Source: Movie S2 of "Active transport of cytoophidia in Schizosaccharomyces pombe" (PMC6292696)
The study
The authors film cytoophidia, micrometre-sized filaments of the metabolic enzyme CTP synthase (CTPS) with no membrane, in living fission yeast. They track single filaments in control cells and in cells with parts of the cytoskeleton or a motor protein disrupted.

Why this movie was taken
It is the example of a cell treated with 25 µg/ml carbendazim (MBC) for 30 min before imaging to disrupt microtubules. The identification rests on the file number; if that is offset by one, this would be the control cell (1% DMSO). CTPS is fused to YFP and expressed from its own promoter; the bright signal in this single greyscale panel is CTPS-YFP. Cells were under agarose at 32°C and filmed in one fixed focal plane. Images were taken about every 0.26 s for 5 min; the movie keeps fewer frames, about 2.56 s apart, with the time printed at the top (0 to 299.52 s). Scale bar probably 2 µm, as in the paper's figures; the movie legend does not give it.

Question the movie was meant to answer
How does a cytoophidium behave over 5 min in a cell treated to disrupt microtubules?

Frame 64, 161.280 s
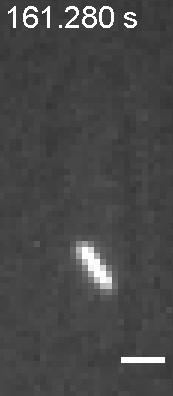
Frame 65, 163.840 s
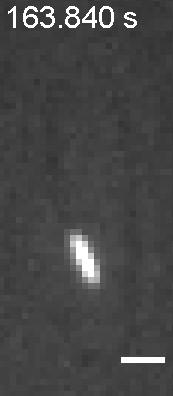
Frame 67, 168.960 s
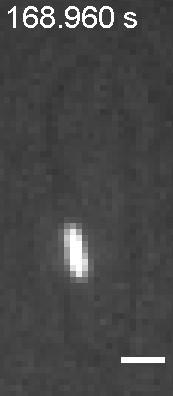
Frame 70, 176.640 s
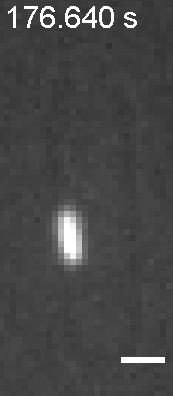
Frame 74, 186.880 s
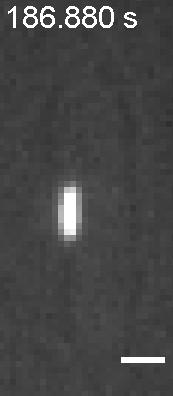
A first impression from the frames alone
A micrometre-sized CTPS rod makes one sustained one-way slide after 150 s of local wandering. Frames: from about 151 to 192 s the rod slides nearly 3.8 µm (if the bar is 2 µm) along its axis with no measurable reversal. Before that it stayed within about 1 µm of its start. Inference: this looks like a switch from local jostling to a driven state, not one random walk, and if MBC worked it does not need intact microtubules. The background predicts mobility but not a two-state pattern. This is one event in one cell, and the window was chosen after seeing the track.

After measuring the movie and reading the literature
Enzyme rod's long slide is already plotted
A rod of the enzyme CTP synthase jostles in place for two and a half minutes and then slides about 3.7 micrometres one way in a yeast cell treated to remove microtubules; the slide is real, but the source paper already plots this same slide and puts such runs down to myosin V moving on actin.

Cytoophidia are rods of CTP synthase without a membrane. In this MBC-treated cell one rod jostles near one end and then slides to beside the cell middle. The first reader suspected a switch from jostling to a driven state. The slide is real and is the paper's own example; a discrete switch is not proved by this track alone.

This is one slide in one rod. For the first 60 frames the rod travels a 9.9 µm path yet ends 0.76 µm from its start. Between 151 and 192 s it moves 3.67 µm net along a 4.21 µm path, with one backward step of 0.01 µm. None of 5,000 shuffled tracks and 0.06% of sign-flipped tracks moved that far in 16 steps, nor did any of 5,000 confined walks built from the first 60 frames. A search over all windows chose frames 61-76 by itself, p=0.002. Cell drift is at most about 0.4 µm, and the better estimate is 0.11 µm. Rod length is steady.

One test went against the two-state reading. A single-state walk with correlated steps, fitted to the whole track, gives such a displacement with p=0.046 and such a segment with p=0.117. The longest same-sign run is also unremarkable (p=0.064). Plain and confined diffusion fail, then, but persistent motion without a switch does not.

The other movies, one cell each, behave as expected: the control rod runs 3.45 µm, and the rods without actin filaments or without Myo52 show no segment beyond chance. The weight comes from the paper's counts: directed phases number 175 in 202 control tracks, 108 in 129 MBC, 0 in 75 LatA and 1 in 114 myo52Δ.

Figure 2 shows this very cell. Panel D marks this slide with a red dashed line and a later, shorter one with another; panels B and C show the same as path and kymograph. The text calls them two obvious directed phases. Local MSD exponents are in Figure 4E, and the legend of Figure S2 reports microtubule loss in tubulin-CFP cells; its image could not be displayed. The match also settles which movie this is and the scale bar.

The best explanation is a Myo52 run on actin. In this cell that is inferred, since neither is labelled. Myo52 also carries exocyst dots on cables in this yeast, at about 1.2 µm/s, far faster than this rod. The one unreported detail, a tilt before departure, fits only 1 of 5 tilt episodes. Nothing here is new.

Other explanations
1. Memoryless or confined single random walk with a lucky stretch: about 1%. Rejected by shuffled, sign-flipped and confined nulls. The cell was chosen as an example, which weakens these p values.
2. One state with persistent steps, without a discrete switch: not excluded. It describes the statistics, not the cause; a motor could produce it.
3. Cell or stage drift: about 1%; at most about 0.4 µm of 3.67 µm.
4. Rotation or focus shifting the centroid: <1%.
5. Surviving microtubules: about 3%; untested in this cell, but LatA and myo52Δ populations argue against it.
6. Passive carriage by moving cable, organelle or cytoplasm: about 5%. The paper credits its single myo52Δ directed phase to actin fluctuation; not separable here.

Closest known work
PMC6292696 (opened, the source): same event, plotted and marked; nothing in the finding is left as new.
PMC4232767 (opened, matching passages): cytoplasmic cytoophidia in S. pombe move dynamically but constrained over 10 min; microtubule or actin basis left open. Same object, no directed runs analysed.
PMC3386988 (opened, matching passages): Sec3, Sec5 and Exo70 dots carried by Myo52 along actin cables at about 1.2 µm/s, not seen in myo52Δ. Same proposed transport system; cargo differs and is about ten times faster than this rod (0.09 µm/s).

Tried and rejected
Drift (with inserted shifts recovered as a check): too small. Duplicate frames: none. Focus: small signal change only. Memoryless and confined nulls: rejected. Two-state switch against a correlated one-state walk: not settled. Tilt as a forerunner: 1 of 5 episodes, not claimed. Second run at frames 95-104 (1.40 µm): the paper's second red line, but not separable from chance by my test (p=0.35). Nucleus as destination: only a faint haze near mid-cell, no marker.

